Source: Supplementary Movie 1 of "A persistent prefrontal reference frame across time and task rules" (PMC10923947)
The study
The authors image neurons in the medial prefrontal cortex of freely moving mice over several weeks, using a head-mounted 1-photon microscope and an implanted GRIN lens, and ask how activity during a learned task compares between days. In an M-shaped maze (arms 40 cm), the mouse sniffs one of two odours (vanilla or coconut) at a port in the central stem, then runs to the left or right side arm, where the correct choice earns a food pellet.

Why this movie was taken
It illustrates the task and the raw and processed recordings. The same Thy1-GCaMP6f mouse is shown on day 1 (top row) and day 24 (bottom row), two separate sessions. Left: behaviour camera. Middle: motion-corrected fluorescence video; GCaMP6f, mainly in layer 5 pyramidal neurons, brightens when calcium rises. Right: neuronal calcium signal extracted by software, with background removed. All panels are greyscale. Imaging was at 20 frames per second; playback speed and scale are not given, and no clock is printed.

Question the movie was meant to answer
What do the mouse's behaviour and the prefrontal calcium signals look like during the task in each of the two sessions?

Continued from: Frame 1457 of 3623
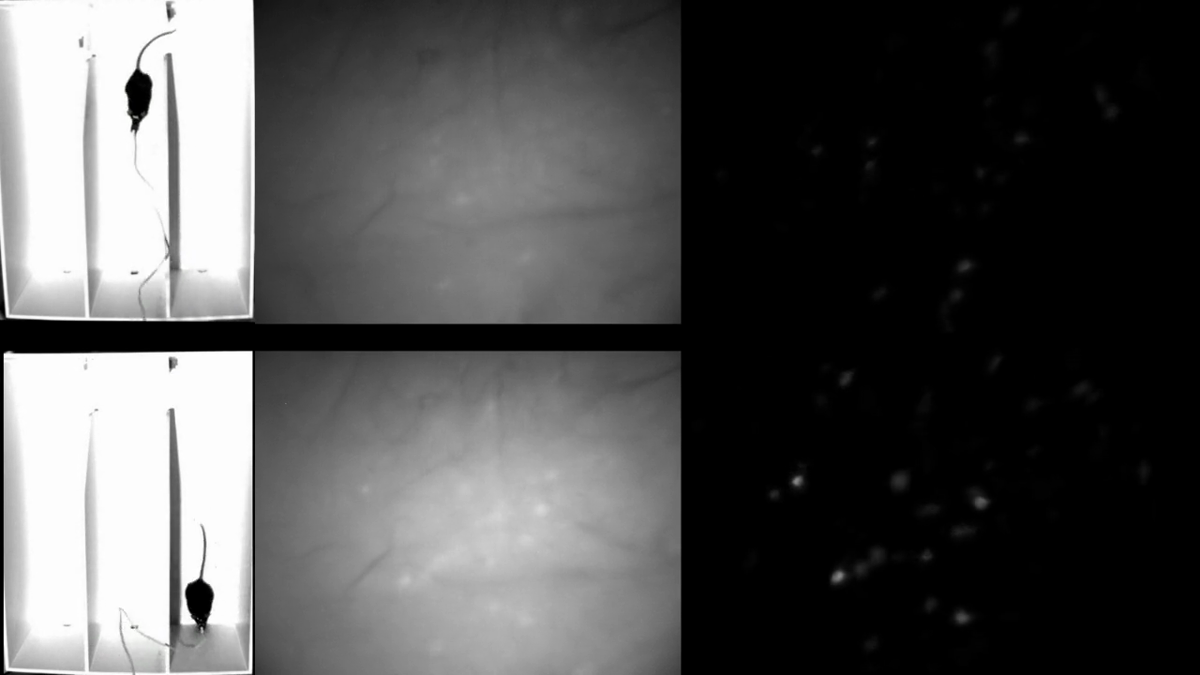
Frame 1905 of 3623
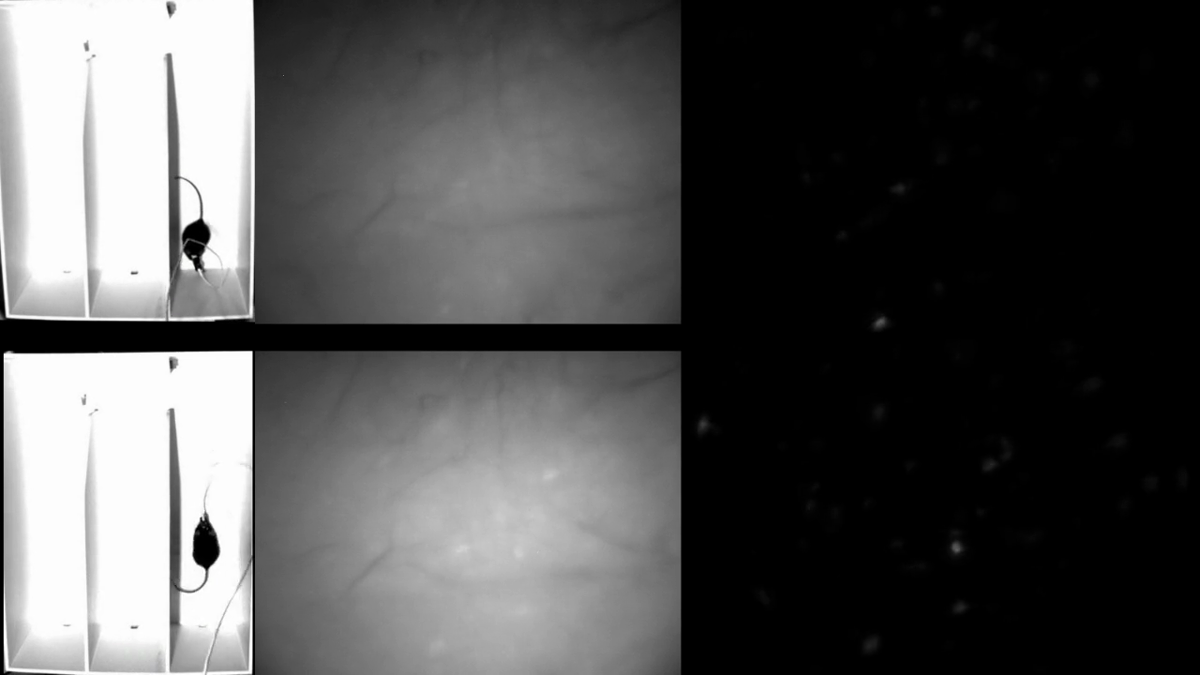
The prefrontal population quiets again at the arm end on day 24, now in the right arm. The cells bright on arrival dim within about 50 frames while the mouse stays head-down, so the quiet state is not tied to the left arm. Eating or trial completion fits better, though no pellet is visible. One peripheral soma stays lit early in the pause before fading, so the population is not uniformly suppressed. As the mouse turns to leave, a soma that also led both exits from the left arm brightens, so leaving a food end may recruit it whichever arm it is.

On day 1 the mouse completes another trial, again to the right. Its port stay engages mostly the same cells as before (correlation 0.86-0.88), and the departure group in the stem repeats almost exactly (about 0.95). The familiar arrival neurons are then bright at the arm end, but the quieting comes late: about 11 cells are still bright 100-150 frames after arrival, against 4 in the earlier pauses, and activity thins only after the mouse shifts its posture. One corner cell flares again during this restless period, clearly in the raw signal, so it does not follow that location alone.

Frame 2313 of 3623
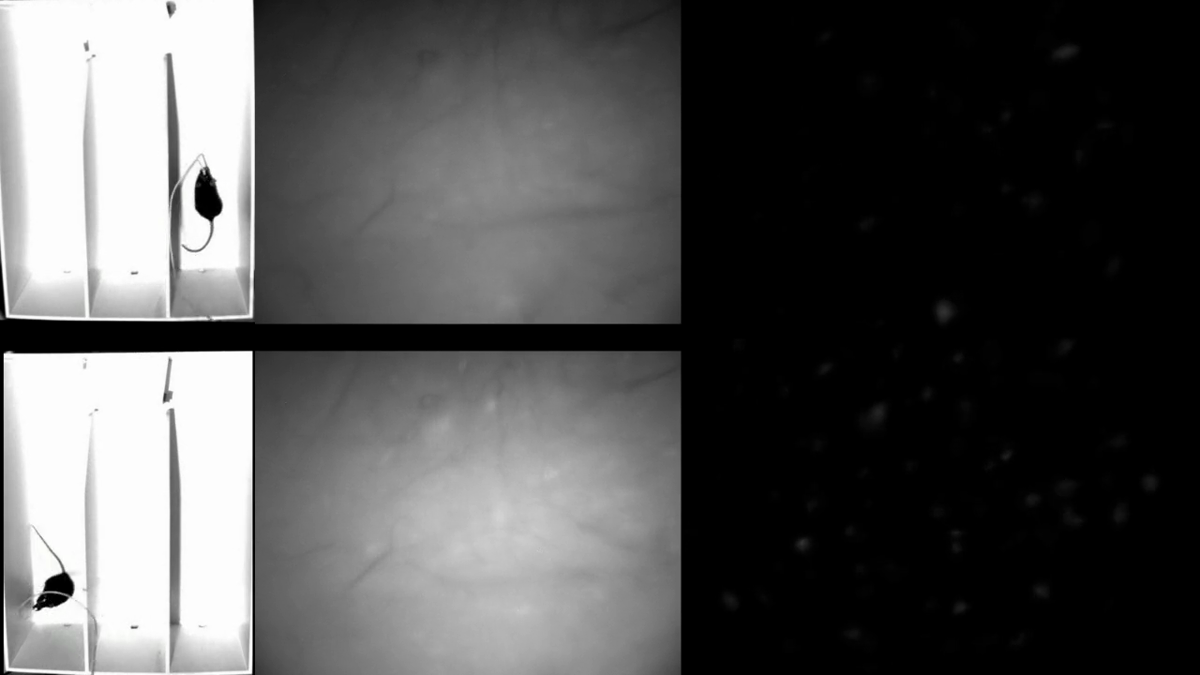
The prefrontal population on day 24 goes through the port-to-arm sequence again, but this left trial is unusual. Few somata are active down the stem, then many brighten at the port. Low in the stem the active set is almost that of the earlier right run (correlation 0.97; about 0.8 with the earlier left runs) although the mouse follows much the same path. Only in the left arm does the earlier left pattern return, and the usual arrival neurons fire at the end.

The usual quieting then fails. About 12-14 cells stay bright for some 200 frames, with turnover, where earlier day 24 pauses had fallen to 2-5, and the mouse begins to leave after about 200 frames instead of about 450. An unrewarded error, with the population still set for the right, would probably explain this, but neither odour nor pellet is visible. In other recordings from this task, population bursts are commoner in error than in correct trials (PMC12999172). It suggests that eating, rather than arrival or stillness, quiets the population.

On day 1 the population stays sparse through a long pause and as the mouse turns. One soma, faintly visible in the raw fluorescence, rises after the turn and is brightest as the mouse heads up the arm, so departure begins without broad recruitment.

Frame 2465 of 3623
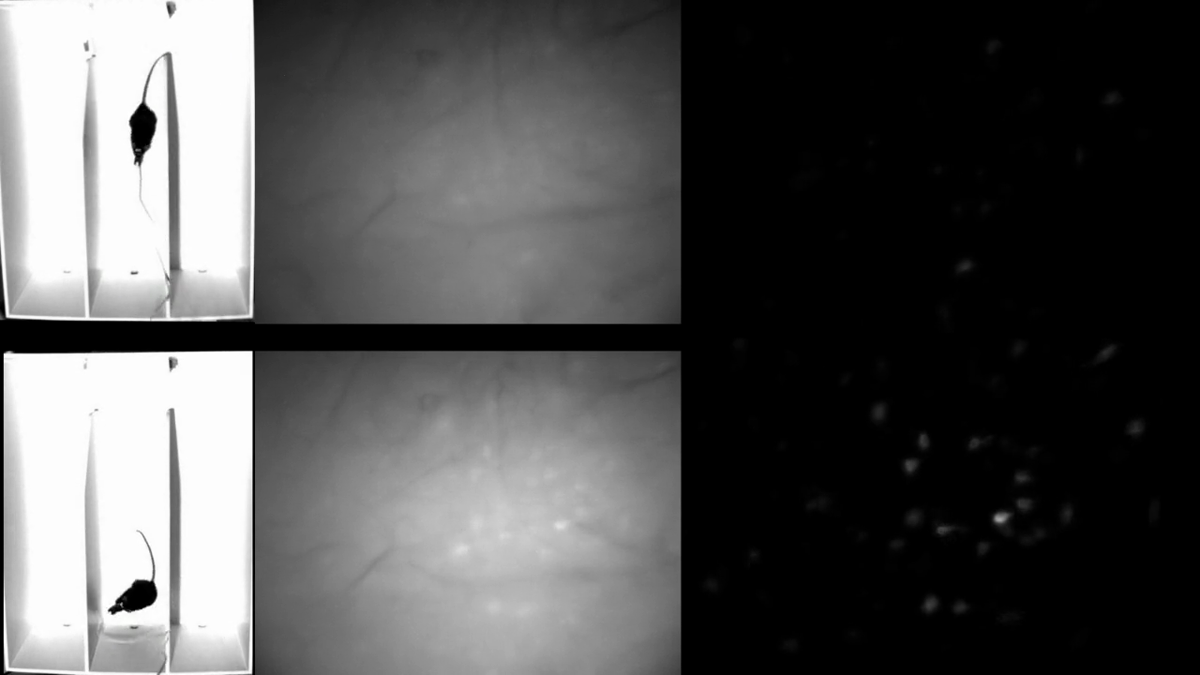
The day 24 prefrontal population again builds up at the port, the fourth time in this session, and here the group is at its brightest as the mouse begins to turn away. The return run involves few cells: a peripheral soma, clear in the raw fluorescence, is bright near the corner out of the left arm and gone in the stem, where another takes over. Many neighbours then brighten at the port, with changing membership, and somata sharpen in the raw fluorescence at the turn. Activity therefore spans waiting and departure. It could reflect odour evaluation or preparing the choice, but early movement could add to it, and the arm is not yet chosen.

On day 1 the soma that rose after the turn stays dimly lit while the mouse lingers near the corner, so it does not simply follow running. It fades as the mouse crosses the junction and heads down the stem, and a close neighbour takes over. Recruitment before the port is sparse in both sessions.

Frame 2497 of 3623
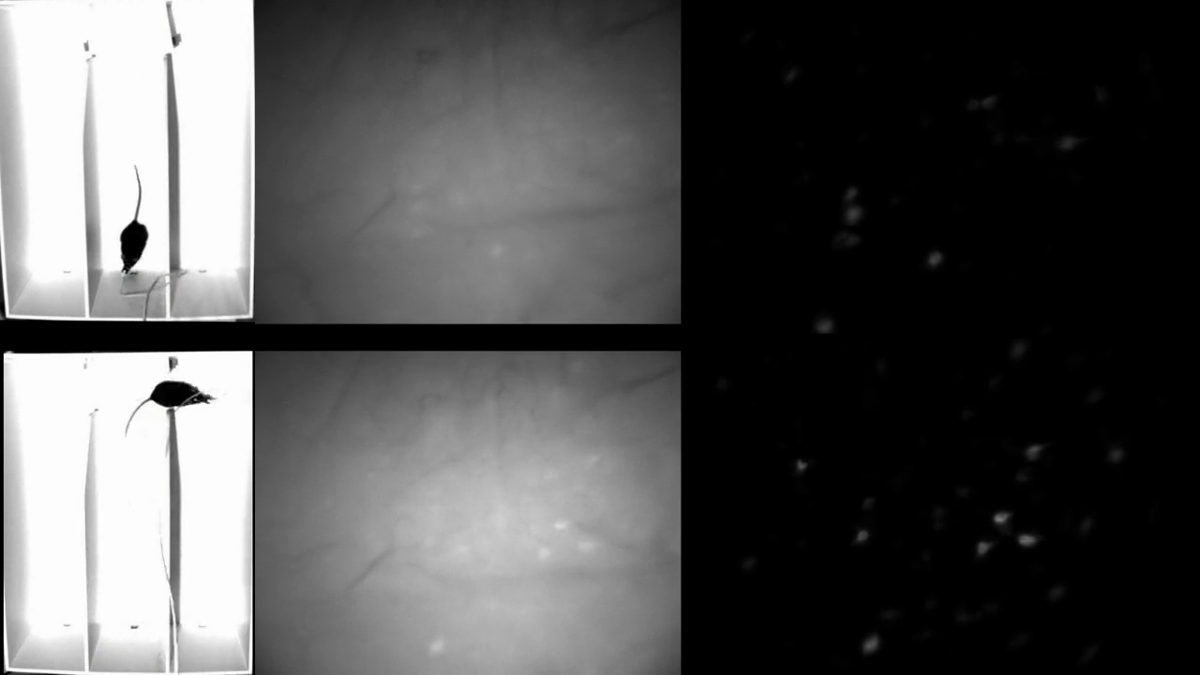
On day 24 the broad port population shrinks to a smaller active group as the mouse runs up the stem and turns toward the right arm. Many cells fade over the turn and departure, but the brightest soma and a few neighbours stay lit all the way to the junction. GCaMP6f would probably have dimmed more without new spikes. The set is nearly that of the earlier right run (correlation 0.96), and these cells were much weaker on the first two left runs through the same stem, so running alone does not explain them. They probably carry information about the odour or the intended side. They were equally bright before the last left run, the short one, so they do not simply dictate the arm taken. A distant soma, clear in the raw fluorescence, comes on after the turn, while the mouse is still low in the stem, so it is not purely a junction response.

On day 1 the mouse reaches the port and several somata brighten near arrival; one begins during the approach. Another, faintly visible in the raw fluorescence, lies almost where a day 24 cell was bright at the port, so it is probably the same neuron, active at a similar task step across sessions.

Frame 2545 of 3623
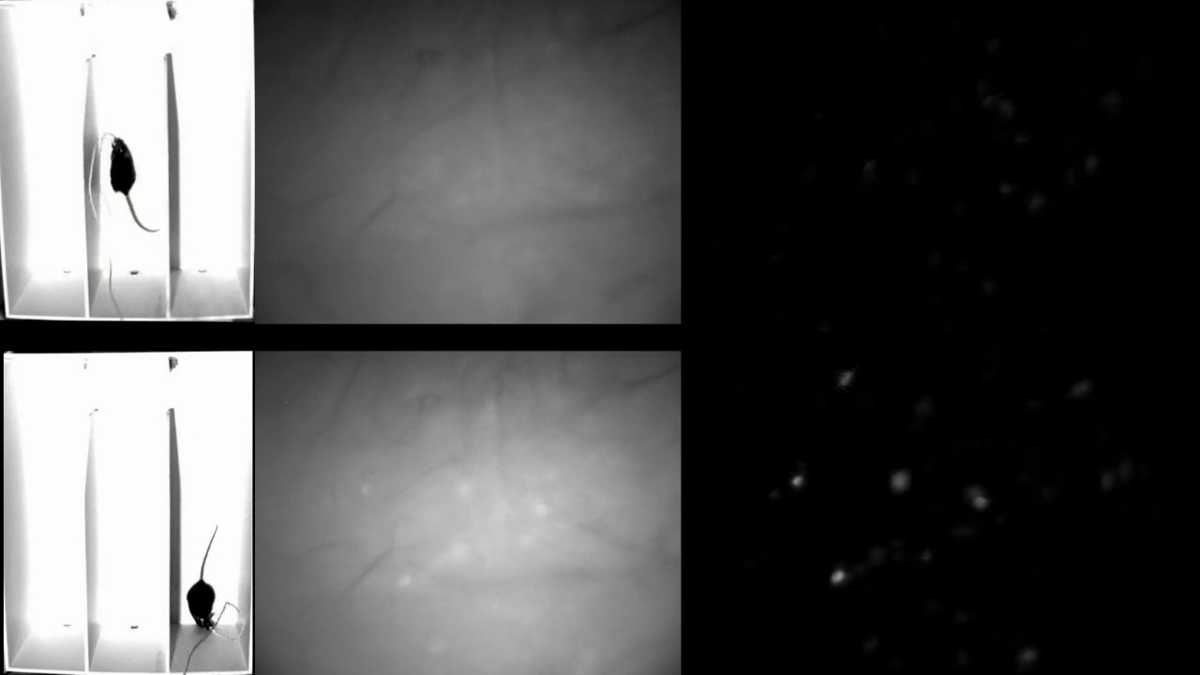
On day 24 the prefrontal population passes activity from the port-to-choice group to the arm-end group as the mouse runs down the right arm. The cells that stayed lit to the junction fade early in the run, as does the distant soma. Others brighten partway down. The widely spaced arrival neurons then light up and stay lit once the mouse is head-down, some also clear in the raw fluorescence. They are the same cells as at every earlier day 24 arrival, in either arm (correlation about 0.9 or higher). Because the run has ended, running alone cannot sustain them; reaching the food end, expecting food or starting to eat fits better, though no pellet is visible. The usual arm-end quieting has not yet set in fully.

On day 1 the port stay is brief and recruits a largely different set from the earlier ones (correlation about 0.4-0.5, against about 0.9 among them). A soma brightens as the mouse turns, but as it starts up the stem the group that was bright at all three earlier departures is nearly dark. Those departures all led to the right, so a different odour or intended side could explain the change; the short stay may also contribute.

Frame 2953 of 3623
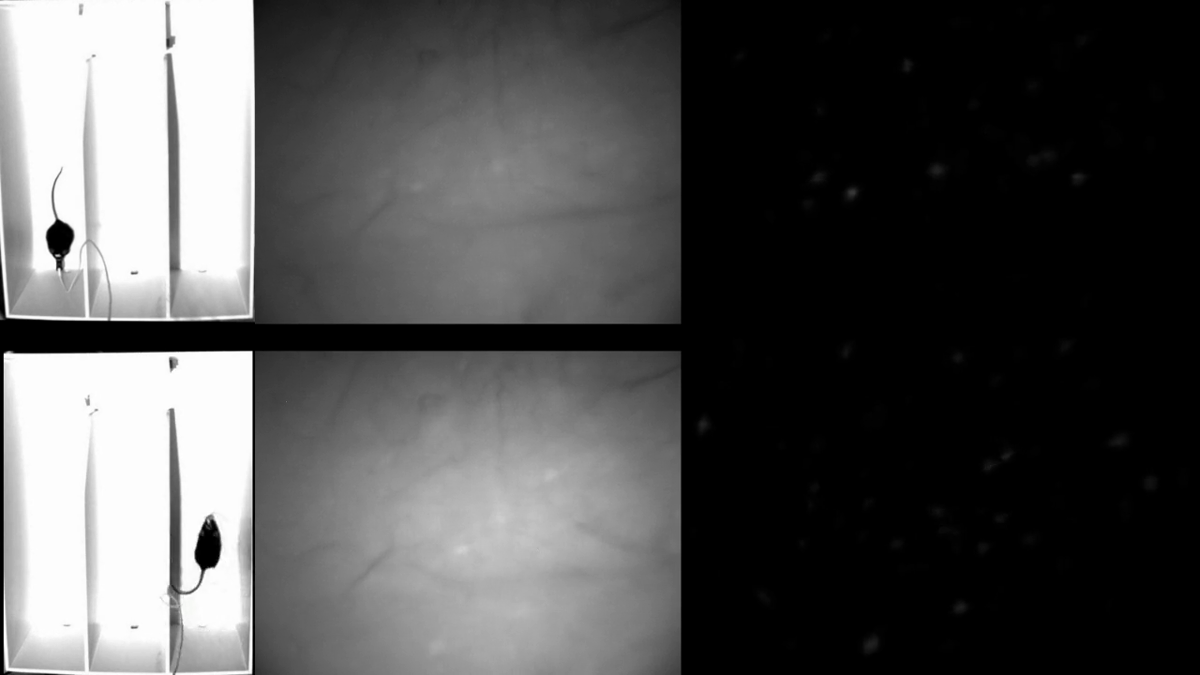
The day 1 mouse now takes the left arm for the first time in the session, so the stem group that stayed dark at departure had been active only before right runs. Choice or odour therefore fits that group better than place in the stem. At the left end, however, the neurons that fired at all three right-arm arrivals fire again (correlation about 0.92), two of them staying prominent longest. Approach to food thus recruits a common set whichever arm is chosen, as on day 24.

The population then quiets at the reward end in both sessions, in the left arm on day 1 and in the right on day 24, so the quiet state is not tied to one arm. On day 24 the arm-end group fades early while the mouse keeps nearly the same posture, so location alone does not sustain it. This pause lasts about 420 frames, near the usual length, and the quieting missing from the short left visit is back, which again points to eating, although no pellet is visible. A few cells flash during the pause, and another sparse set is active late in it and as the mouse runs back up the arm. On day 1 scattered cells also rise while the mouse stays head-down, so a late rise need not mean imminent departure.

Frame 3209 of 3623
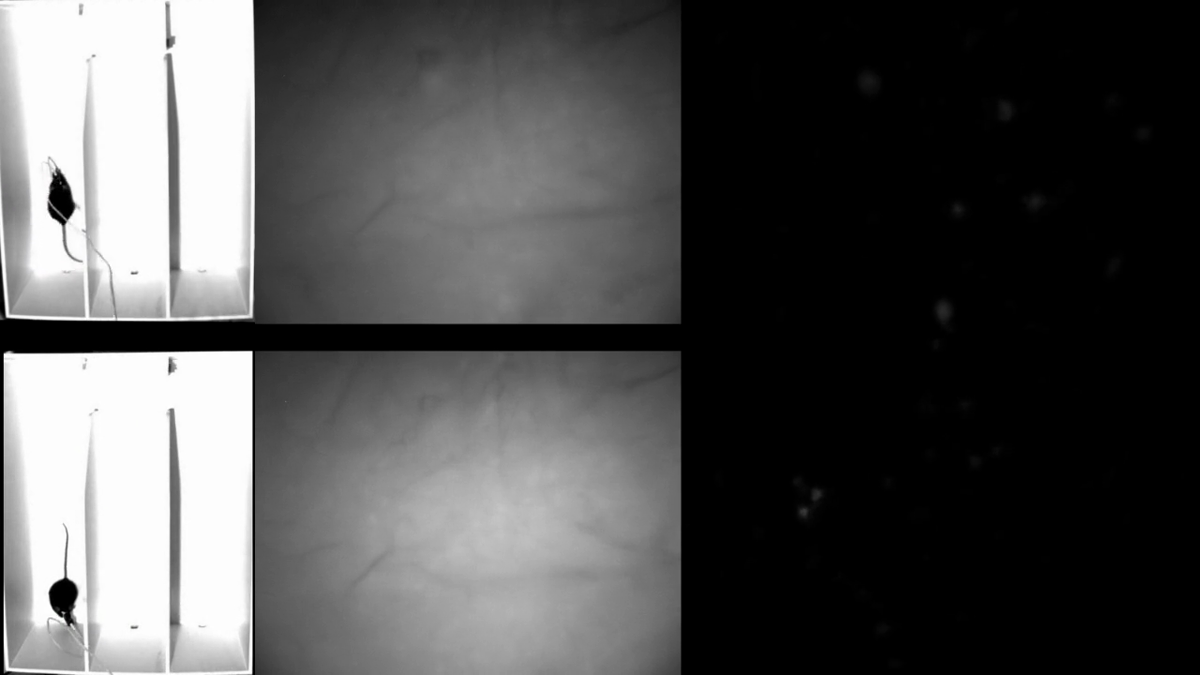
The day 24 prefrontal population repeats the port-to-reward sequence, and a left run follows a right one. Few cells are active on the way down the stem, but a broad group, sharp in the raw fluorescence, is bright as the mouse turns at the port. This group resembles those before the first two left runs (correlation 0.86-0.89) more than those before the right runs (0.6-0.7), and the right-run cells in the stem are weak again. Returning to the left pattern argues that it follows odour or choice rather than slow drift. A smaller set is active down the left arm, then the usual arrival neurons fire. Quieting follows: a close pair stays lit into the pause, then fades as a nearby trio brightens while the mouse remains head-down. Such turnover without locomotion suggests brief internal or consummatory signals, though small head or mouth movements are not resolved.

On day 1 the long left-arm pause stays sparse. One soma that also led exits from the right arm stands out as the mouse turns to leave, and several widely spaced cells are modestly active as it starts up the arm, two of them faintly visible in the raw signal. Leaving a food end could recruit them. Departure again lacks a broad cluster.

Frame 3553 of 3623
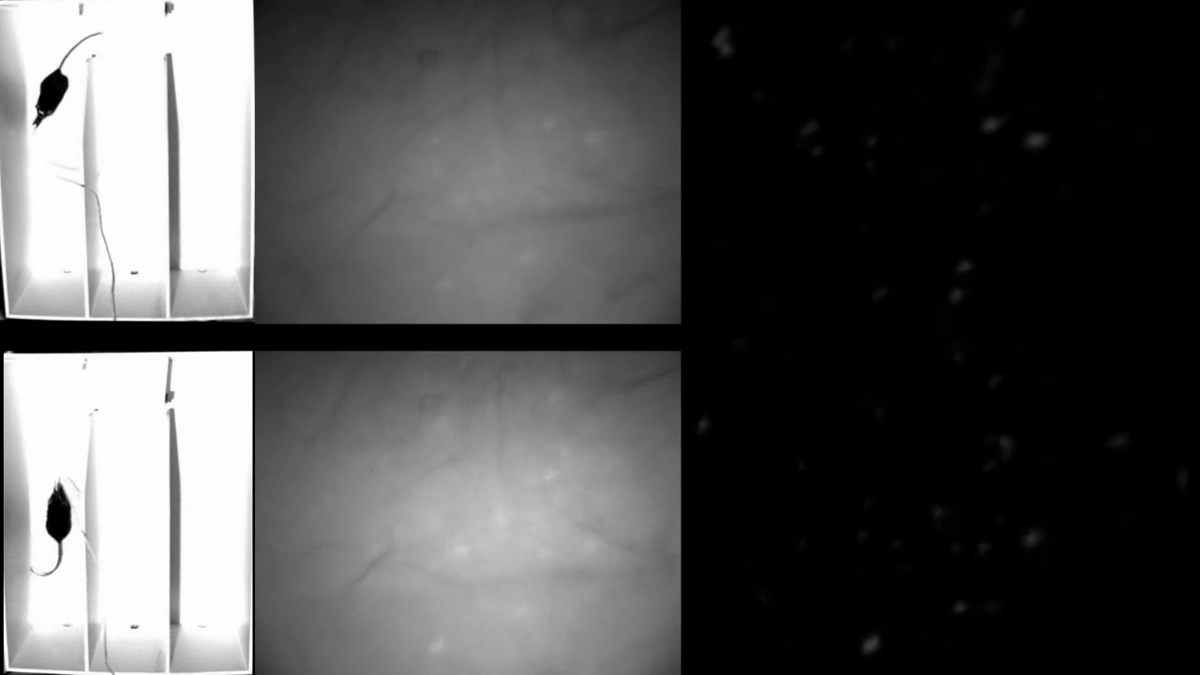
As its long left-arm pause ends, the day 24 prefrontal population re-engages before the mouse leaves. Activity stays sparse for much of the pause; then a few somata brighten, and after the mouse shifts its stance more join while it is still head-down at the arm end. Recruitment peaks there, then falls as the mouse turns. A different and no larger set, including the distant junction neuron, clear in the raw fluorescence, is active as it runs up the arm. Locomotion therefore neither starts nor strengthens this rise; the end of eating or preparation to leave could. The previous day 24 departure, from the right arm, recruited only modest activity, so departures vary.

On day 1 the mouse completes a full return, a port stop and a second consecutive left choice. Cells at the port are scattered and modest, fewer than before the right runs. In the stem the group bright before right runs is again largely dark, as at the previous left choice. One soma, visible in the raw signal, is bright in the stem and again, or still, as the mouse enters the left arm, where others join. It may bridge choice and run, but speed or place could also drive it.

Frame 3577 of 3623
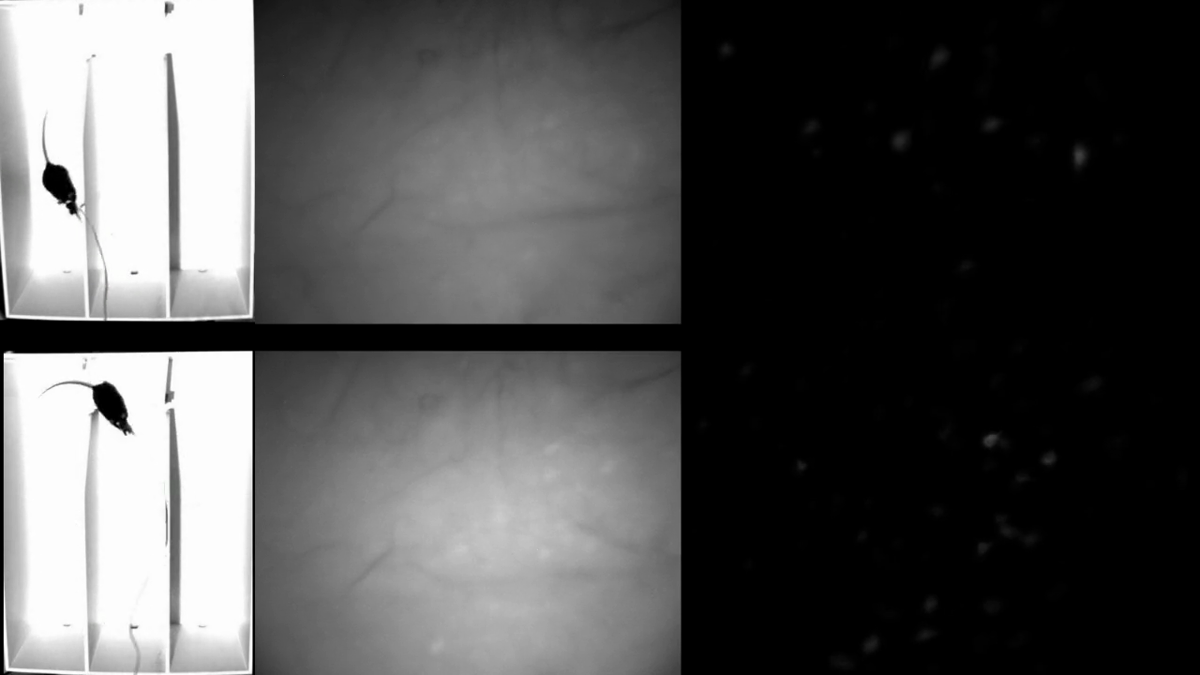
Both sessions show the prefrontal population handing activity to a new set of neurons. On day 1 this happens without the mouse changing arms. It slows partway down the left arm and turns its head toward the stem side. Many cells active on entry fade as it slows, and at least three others brighten in their place. Position changes little late in the interval while these newcomers rise, so slowing, head direction or a brief interruption of the run could recruit them as well as place. The mouse has not reached the arm end, so this is not yet the reward-site quieting.

On day 24 the mouse rounds the corner and enters the stem. A peripheral soma, clear in the raw fluorescence, stays bright through the run and into the turn, then fades. Another brightens near the corner and remains lit with a few neighbours at stem entry. The group thins rather than builds, consistent with the sparse activity seen before earlier port arrivals.

